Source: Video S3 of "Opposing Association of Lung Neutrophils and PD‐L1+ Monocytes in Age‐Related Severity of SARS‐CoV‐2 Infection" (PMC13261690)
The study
The authors infect mice carrying human ACE2 with a low intranasal dose of SARS-CoV-2 and follow neutrophils and monocytes in the lungs by live imaging and flow cytometry, in relation to disease severity and age.

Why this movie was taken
It is one of three conditions compared (non-infected, infected, infected plus anti-Ly6G, an antibody against a neutrophil surface protein). It shows a freshly explanted lung lobe of an ACE2-RGB-Mac reporter mouse, 6 days after infection, with anti-Ly6G, kept at 37°C in oxygenated medium. Two-photon imaging; red (mApple only): neutrophils; cyan (red, green and blue reporters together): monocytes and alveolar macrophages; green: interstitial macrophages; gray: lung tissue structures. Coloured lines are 'dragon tail' track paths computed in Imaris. Single panel; stacks of five planes 3 µm apart (12 µm in total) were taken every 30 s; the printed clock runs from 0 to 24 min. A scale bar is drawn but its length is not stated.

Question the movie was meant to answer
How do neutrophils move, or not move, in the infected lung when anti-Ly6G is given?

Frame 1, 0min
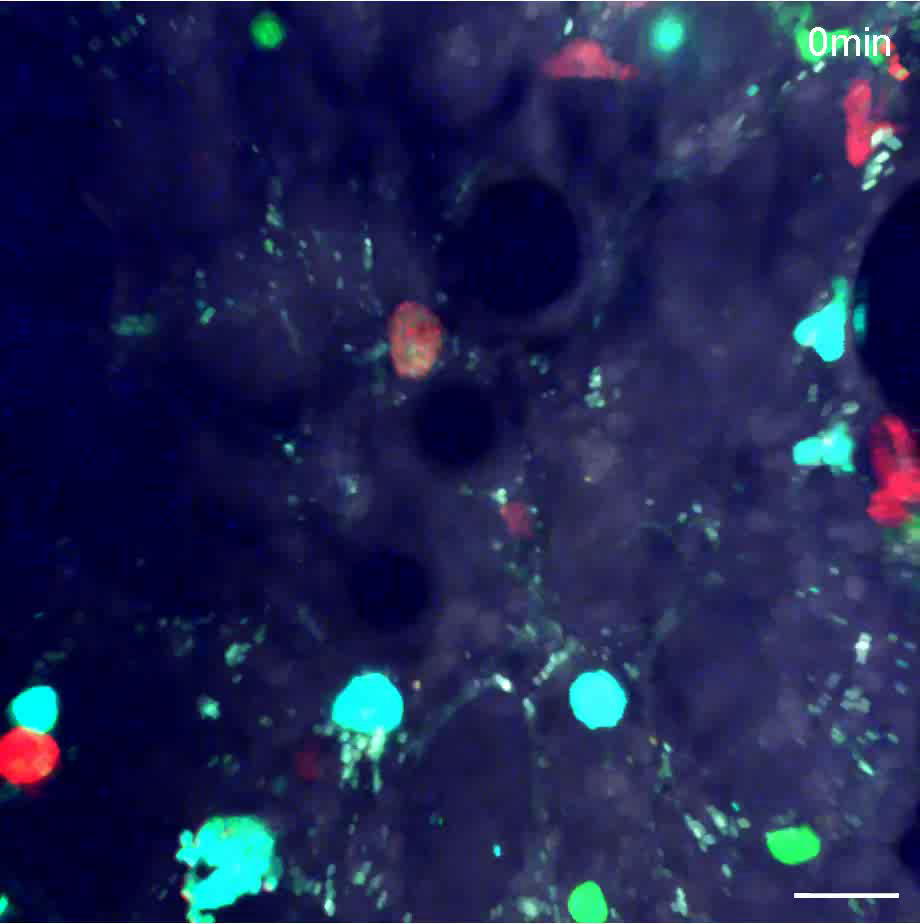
The lung is a thin mesh of alveolar walls and capillaries around airspaces, patrolled by resident macrophages and entered by blood neutrophils and monocytes during infection. Neutrophils normally squeeze through narrow capillaries and crawl through tissue by actin-driven shape change and integrin adhesion. Because this lobe is explanted, blood flow cannot carry them, so sustained displacement should mostly reflect their own motility. The experiment asks what anti-Ly6G does to that motility at day 6. Ly6G is a GPI-anchored neutrophil protein; in other work, antibody binding has depleted neutrophils or altered β2-integrin-dependent migration, depending on clone and dose.

Neutrophils, marked by mApple alone, are still present but sparse and scattered, so any depletion is incomplete here. Some are rounded, including one touching a triple-reporter cell; others, toward the large airspace, are elongated or irregular, suggesting polarisation or confinement in vessels. Dimmer ones probably lie partly outside the 12 µm stack. Among the triple-reporter cells, large round or ragged ones are probably alveolar macrophages and smaller lobed ones may be monocytes. A few compact interstitial macrophages are also present. Dark round spaces are probably airspaces, and the small bright specks may be autofluorescent material or cell debris. No tracks exist yet, so shape alone cannot show who is moving.

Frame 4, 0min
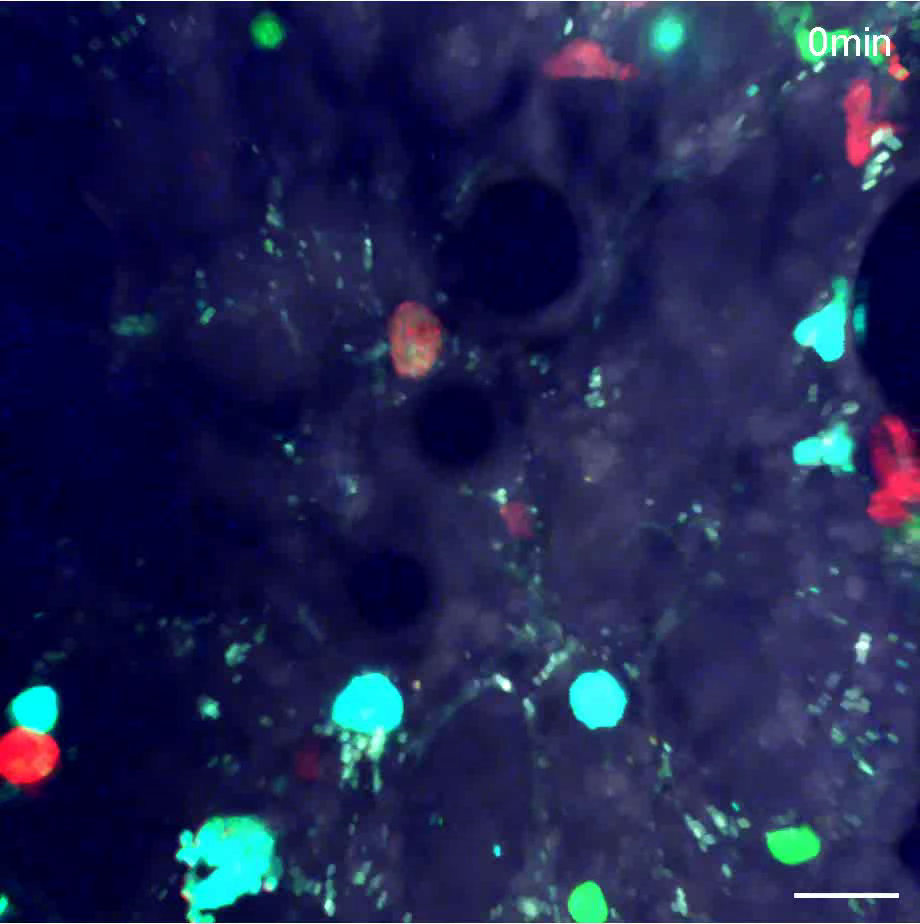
The system has not visibly changed. Every neutrophil, monocyte/macrophage and interstitial macrophage keeps its place and outline, and the clock still reads 0 min, so little or no biological time has passed. This stillness cannot be taken as neutrophil arrest under anti-Ly6G. Crawling neutrophils typically cover several micrometres per minute in other tissues, so a test of motility needs at least a few of the 30 s stacks. It does give a stable starting position for judging later displacement.

One identity needs more caution than I gave it: the oval cell between the two central airspaces has a mixed signal rather than clean mApple alone. It may be a neutrophil overlapping autofluorescent material in the projected stack, or a cell expressing a second reporter, so its behaviour should count less toward the neutrophil answer.

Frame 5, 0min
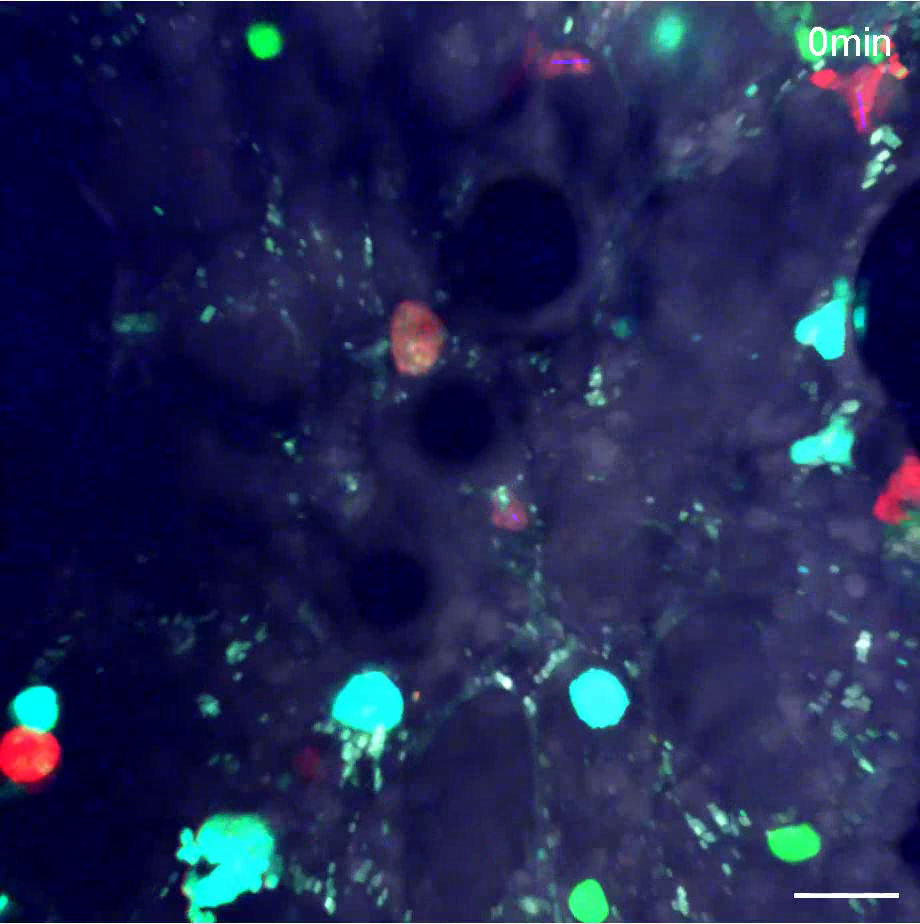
Some neutrophils are already crawling and reshaping, so anti-Ly6G has not stopped all neutrophil movement in this lobe. Probably one 30 s stack has passed under the unchanged clock. The wedge-shaped neutrophil above the central airspaces has moved sideways, with a dim extension now ahead of it. The elongated one near the large airspace has drawn back its lower end and spread into a branched shape toward the nearby interstitial macrophages. Their first tracks span roughly half the width of a rounded neutrophil. The surrounding tissue holds still, so drift cannot explain this. Actin protrusion and rear contraction probably drive it, which supports the earlier reading of elongated cells as polarised.

Another neutrophil beside the large airspace has lost its upper lobe, by retraction or by leaving the imaged volume. The rounded neutrophil touching the triple-reporter cell stays put, as do most macrophages, so motility is uneven. One step cannot separate directed migration from local probing.

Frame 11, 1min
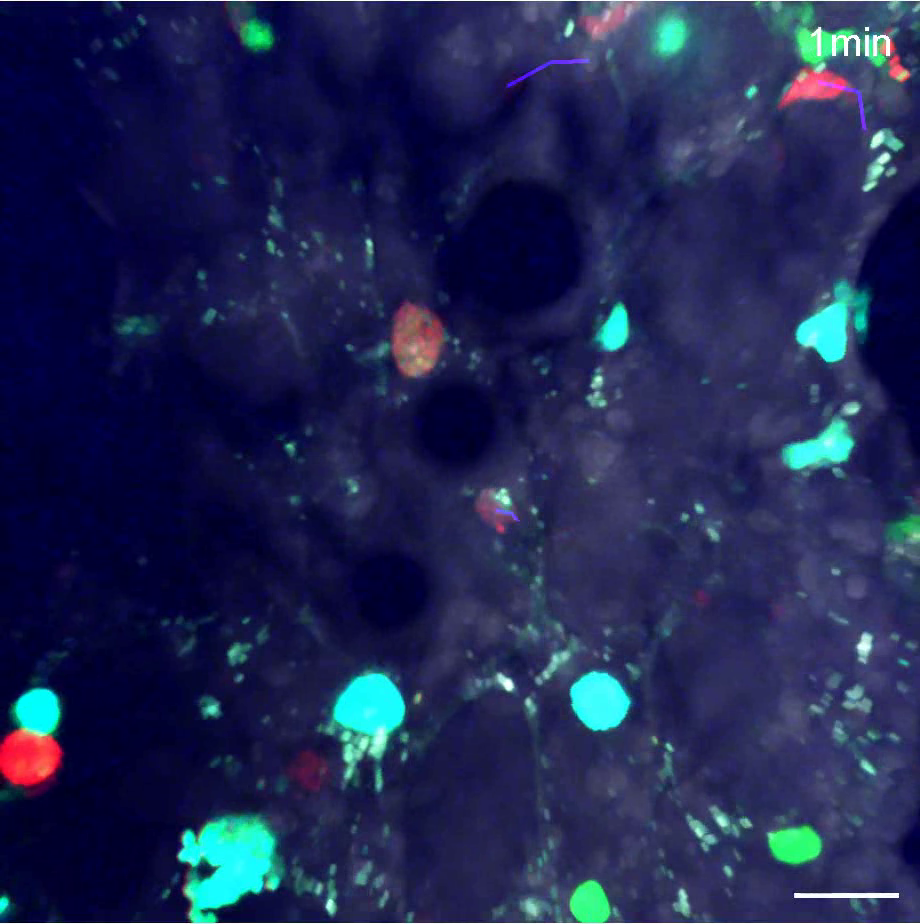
The mobile neutrophils keep crawling from one stack to the next, which looks more like migration than local probing. The neutrophil near the large airspace has pulled in its branches, become a compact elongated body and turned sharply, moving roughly two-thirds of a rounded neutrophil's width in one step. If that width is about 10 µm, this is fast crawling, over 10 µm/min. A small neutrophil below the central airspaces has also shifted.

The wedge-shaped neutrophil's track runs on toward its former dim extension, but its body is barely visible there, so it probably went out of the imaged depth. The neutrophil at the large airspace has vanished too, so its earlier lobe loss was probably part of leaving the volume. Another has appeared at the field's upper edge.

A dim triple-reporter cell is now a bright teardrop, probably a monocyte moving into the stack. The rounded neutrophil and large round macrophages stay put, so the motility is cell-specific.

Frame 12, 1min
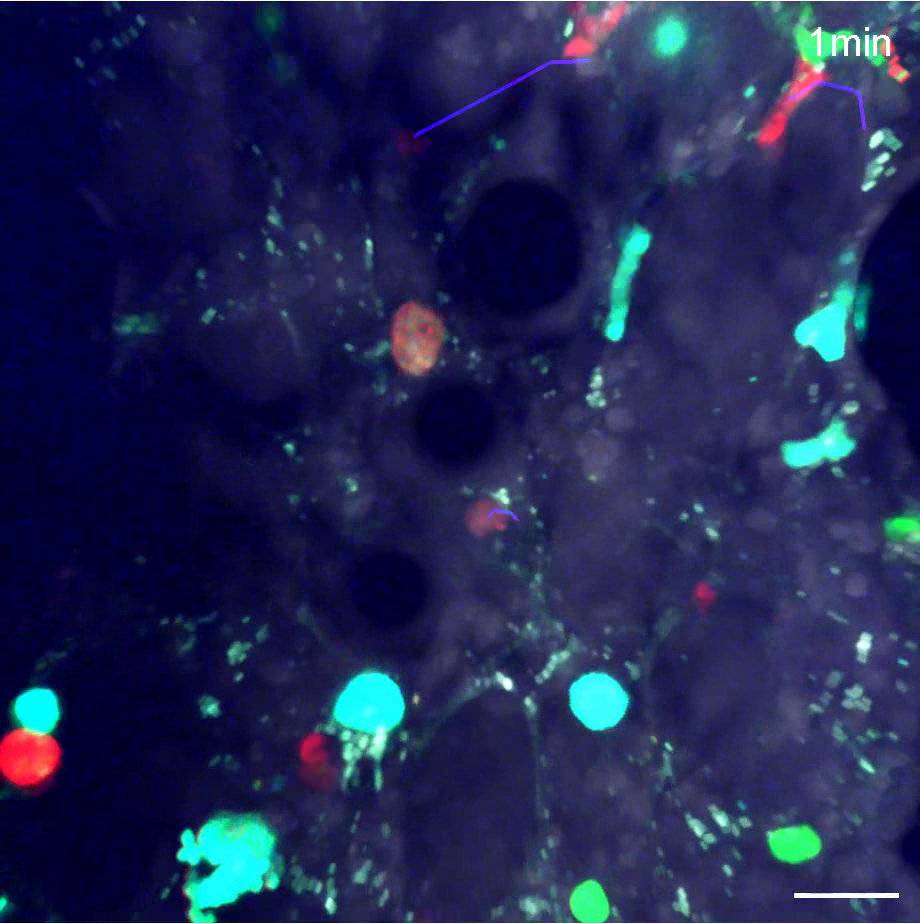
Neutrophil crawling continues, and narrow spaces in the tissue seem to be shaping it. The neutrophil near the large airspace has stretched from a wedge into a slim rod, its front advancing away from the interstitial macrophages while its rear still lies beside them. This fits actin-driven protrusion ahead of rear contraction. The neutrophil at the upper edge has also extended into view. Beside a large round macrophage, a bright neutrophil has come in against the dim round one there; the dim cell keeps its place and outline, so these are probably two cells rather than one cell with a new lobe.

The triple-reporter teardrop has lengthened more than twofold, upward past the airspace, with its lower end nearly fixed. Its even, narrow width suggests a monocyte squeezed into a capillary, though more of it may simply have entered the stack.

The wedge-shaped neutrophil's track now leaps to a faint cell well beyond its last position. That step, nearly two neutrophil widths, would be implausibly fast for crawling, so it may be passive displacement or two different cells linked. The rounded neutrophil remains still.

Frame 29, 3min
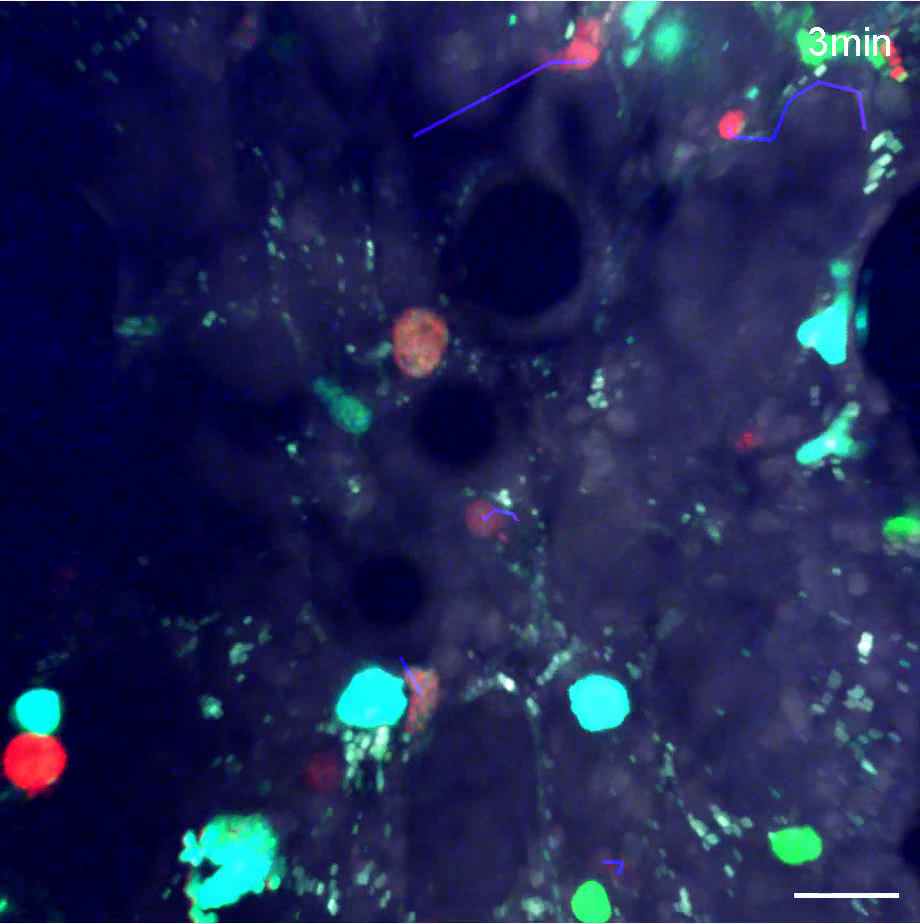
Neutrophils remain motile under anti-Ly6G, but unevenly. The one leaving the interstitial macrophages bent from a rod into a hook, reached out with irregular lobes, then compacted while advancing about a neutrophil width. This probably reflects repeated protrusion and rear retraction while it works through tight spaces. The rounded neutrophil beside the triple-reporter cell stays put.

The probable monocyte migrated too: it kinked into three lobes, thinned, and reached the field's upper edge, covering about four neutrophil widths in roughly two minutes. Its new positions settle my earlier doubt that it was merely entering the stack. Its narrow, deforming passage beside the airspace fits a capillary route, with residual pressure possibly helping.

A weak mixed-signal cell appeared beside a large round macrophage and stretched along its flank; contact is likely, but engulfment is not shown. On the macrophage's other side, the bright neutrophil rounded up against its edge and was gone within about a minute, probably out of the imaged depth, while the dim round neutrophil next to it never moved. That supports two cells there, one mobile and one static. The long track leap gained no supporting steps, so it remains unreliable.

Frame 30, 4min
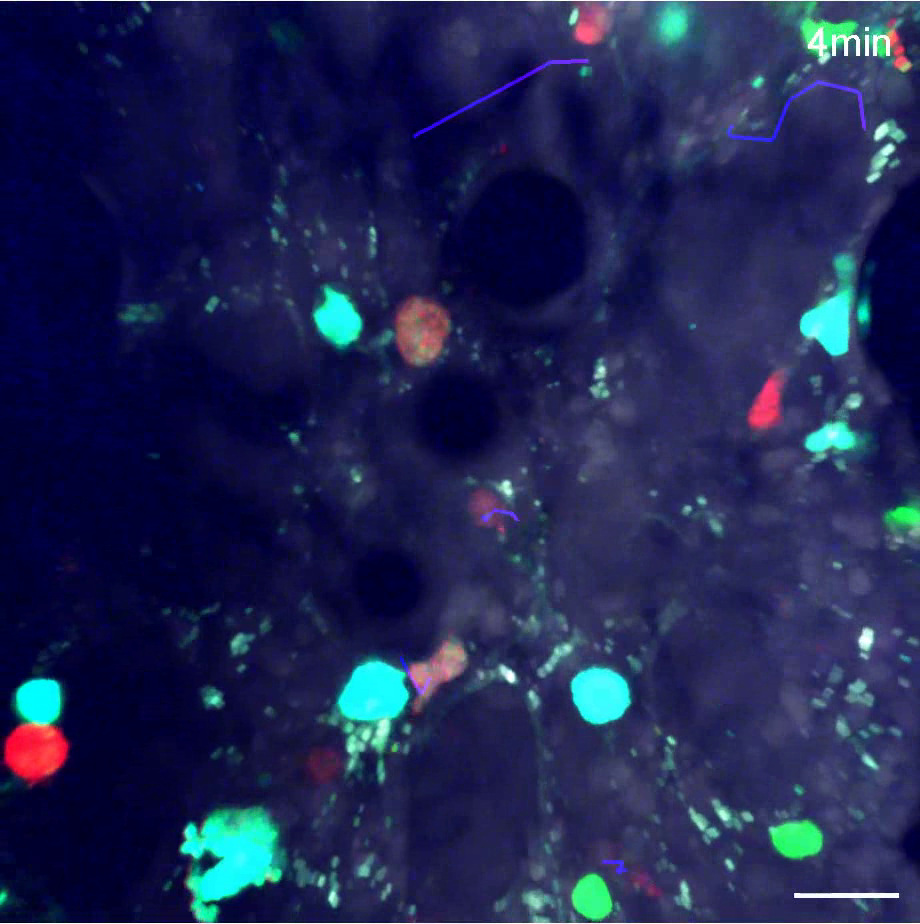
Some cells still migrate under anti-Ly6G while others stay put, and the clearest mover is the weak mixed-signal cell beside the large round macrophage. It has swung away and become two lobes joined by a narrow waist, still touching the macrophage at one end, if at all. This argues against engulfment; it is probably squeezing through a tight gap, although two overlapping cells could look similar. Its identity as a neutrophil remains uncertain.

Near the large airspace, a neutrophil seen only as a faint spot is now a bright, tapered body, so it probably crawled up into the imaged depth. The neutrophil that left the interstitial macrophages has disappeared, probably out of the stack. The one at the upper edge has drawn in its trailing side and rounded up.

The dim triple-reporter cell left of the airspaces has gone, and a bright compact one lies farther up: probably the same cell moving. The rounded neutrophil keeps its place against its triple-reporter neighbour; their small shared shift is tissue drift.

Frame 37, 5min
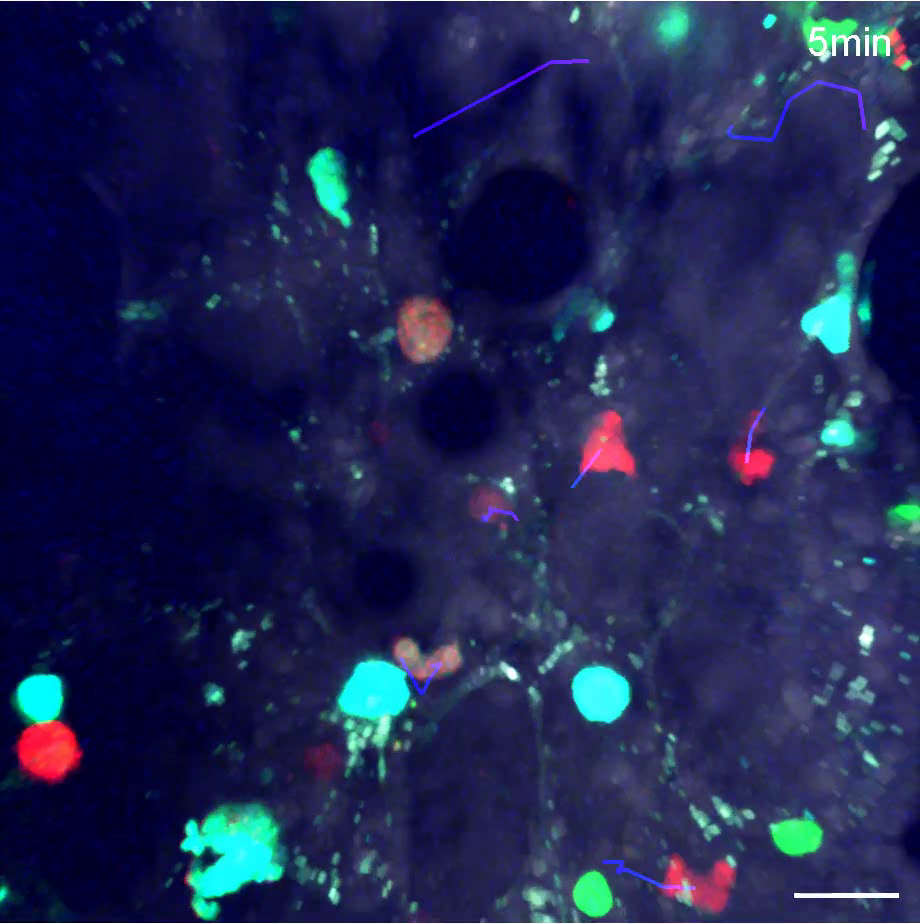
More neutrophils are now crawling within the imaged depth, which strengthens the evidence that those remaining under anti-Ly6G can migrate. The one near the large airspace thinned to a rod, then gathered into a lobed body about a neutrophil width farther on, with a faint trailing strand: probably front extension followed by rear contraction. Right of the central airspaces, another emerged as a small spot with a dim tail and became a broad, three-cornered cell, probably rising from deeper tissue. A third, beside the lower interstitial macrophage, brightened into a two-horned body while moving away. The upper-edge neutrophil disappeared, leaving the imaged volume.

The probable monocyte left of the airspaces moved about two neutrophil widths, tapering to a tail-like rear, which supports my earlier linkage. The mixed-signal cell instead bent into a V and came back toward its macrophage; this looks more like local probing than the passage I proposed. The rounded neutrophil slid slightly along its partner without polarising.

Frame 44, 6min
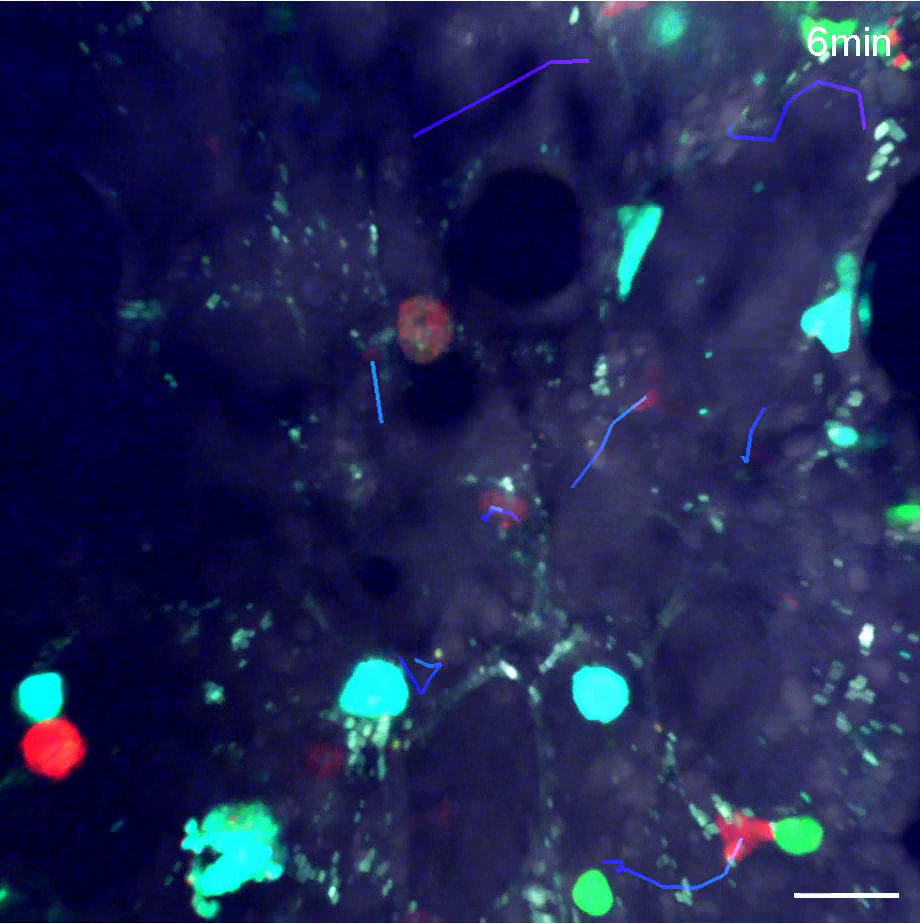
Anti-Ly6G still leaves some neutrophils able to migrate and steer. The one near the lower interstitial macrophage narrowed, turned, and advanced in an arc until a branched arm met a second interstitial macrophage. Contact is probable in this thin projection, but neither a signal between them nor engulfment is shown. The three-cornered neutrophil stretched obliquely, then nearly vanished, with a faint remnant farther along its path.

A triple-reporter cell beside the upper airspace, at first a small fragment, became a rod and then a wedge about a neutrophil width farther on. It is probably another monocyte squeezing through a capillary there.

The mixed-signal cell shrank to a small sphere and disappeared, so it may have been leaving the volume when I called its movement probing. The neutrophil near the large airspace and the left-hand monocyte also vanished. Because two small central airspaces changed outline together, a depth shift may contribute to these losses. The rounded neutrophil remains paired and unpolarised.

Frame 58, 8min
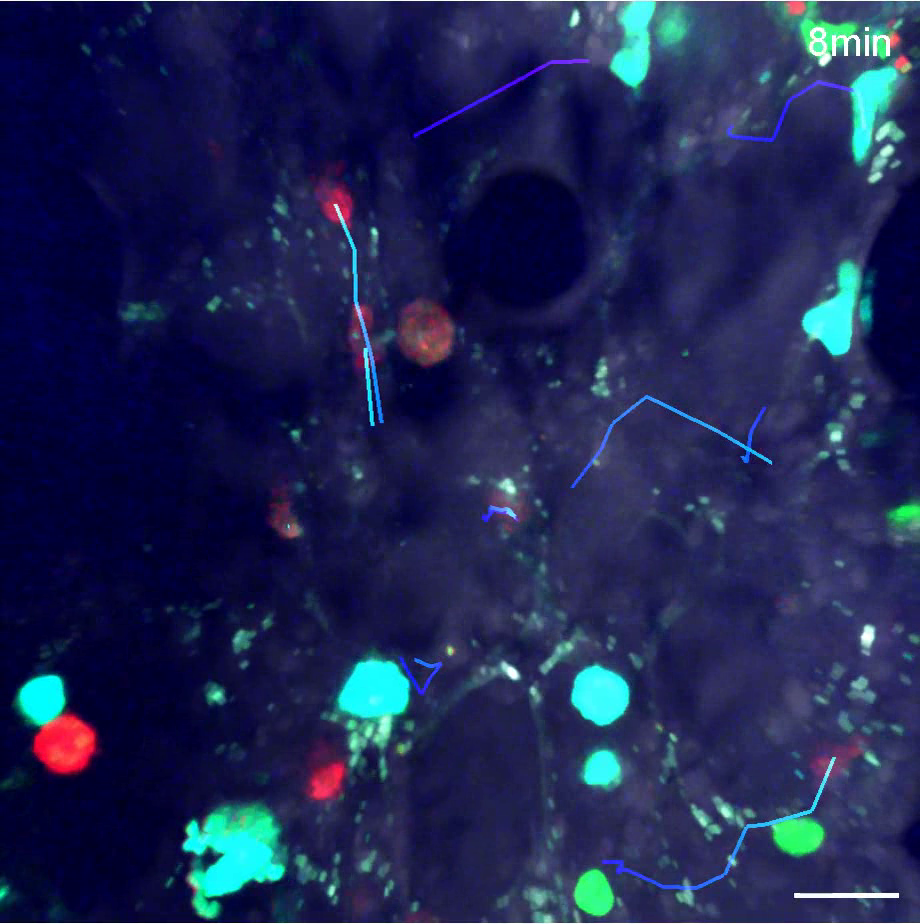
Neutrophils under anti-Ly6G now migrate along shared routes. Left of the central airspaces, one rose into view as a small spot, stretched along a nearly straight line and advanced about two and a half neutrophil widths. A second then took almost the same path behind it. A common capillary or gap could guide both; following a chemical cue is also possible, but this movie cannot separate them.

The branched neutrophil slid over the second interstitial macrophage and left on its far side, so their probable contact was brief, neither stable adhesion nor engulfment. The three-cornered one stretched into a streak with a bright front, then left the imaged volume.

The wedge-shaped monocyte put out three arms, perhaps at a capillary branch, chose the upward one and narrowed. After fading, it probably reappeared at the upper edge, repeating the earlier monocyte's route. Other triple-reporter cells entered the volume. The rounded neutrophil shifted slightly along its partner but stayed unpolarised.

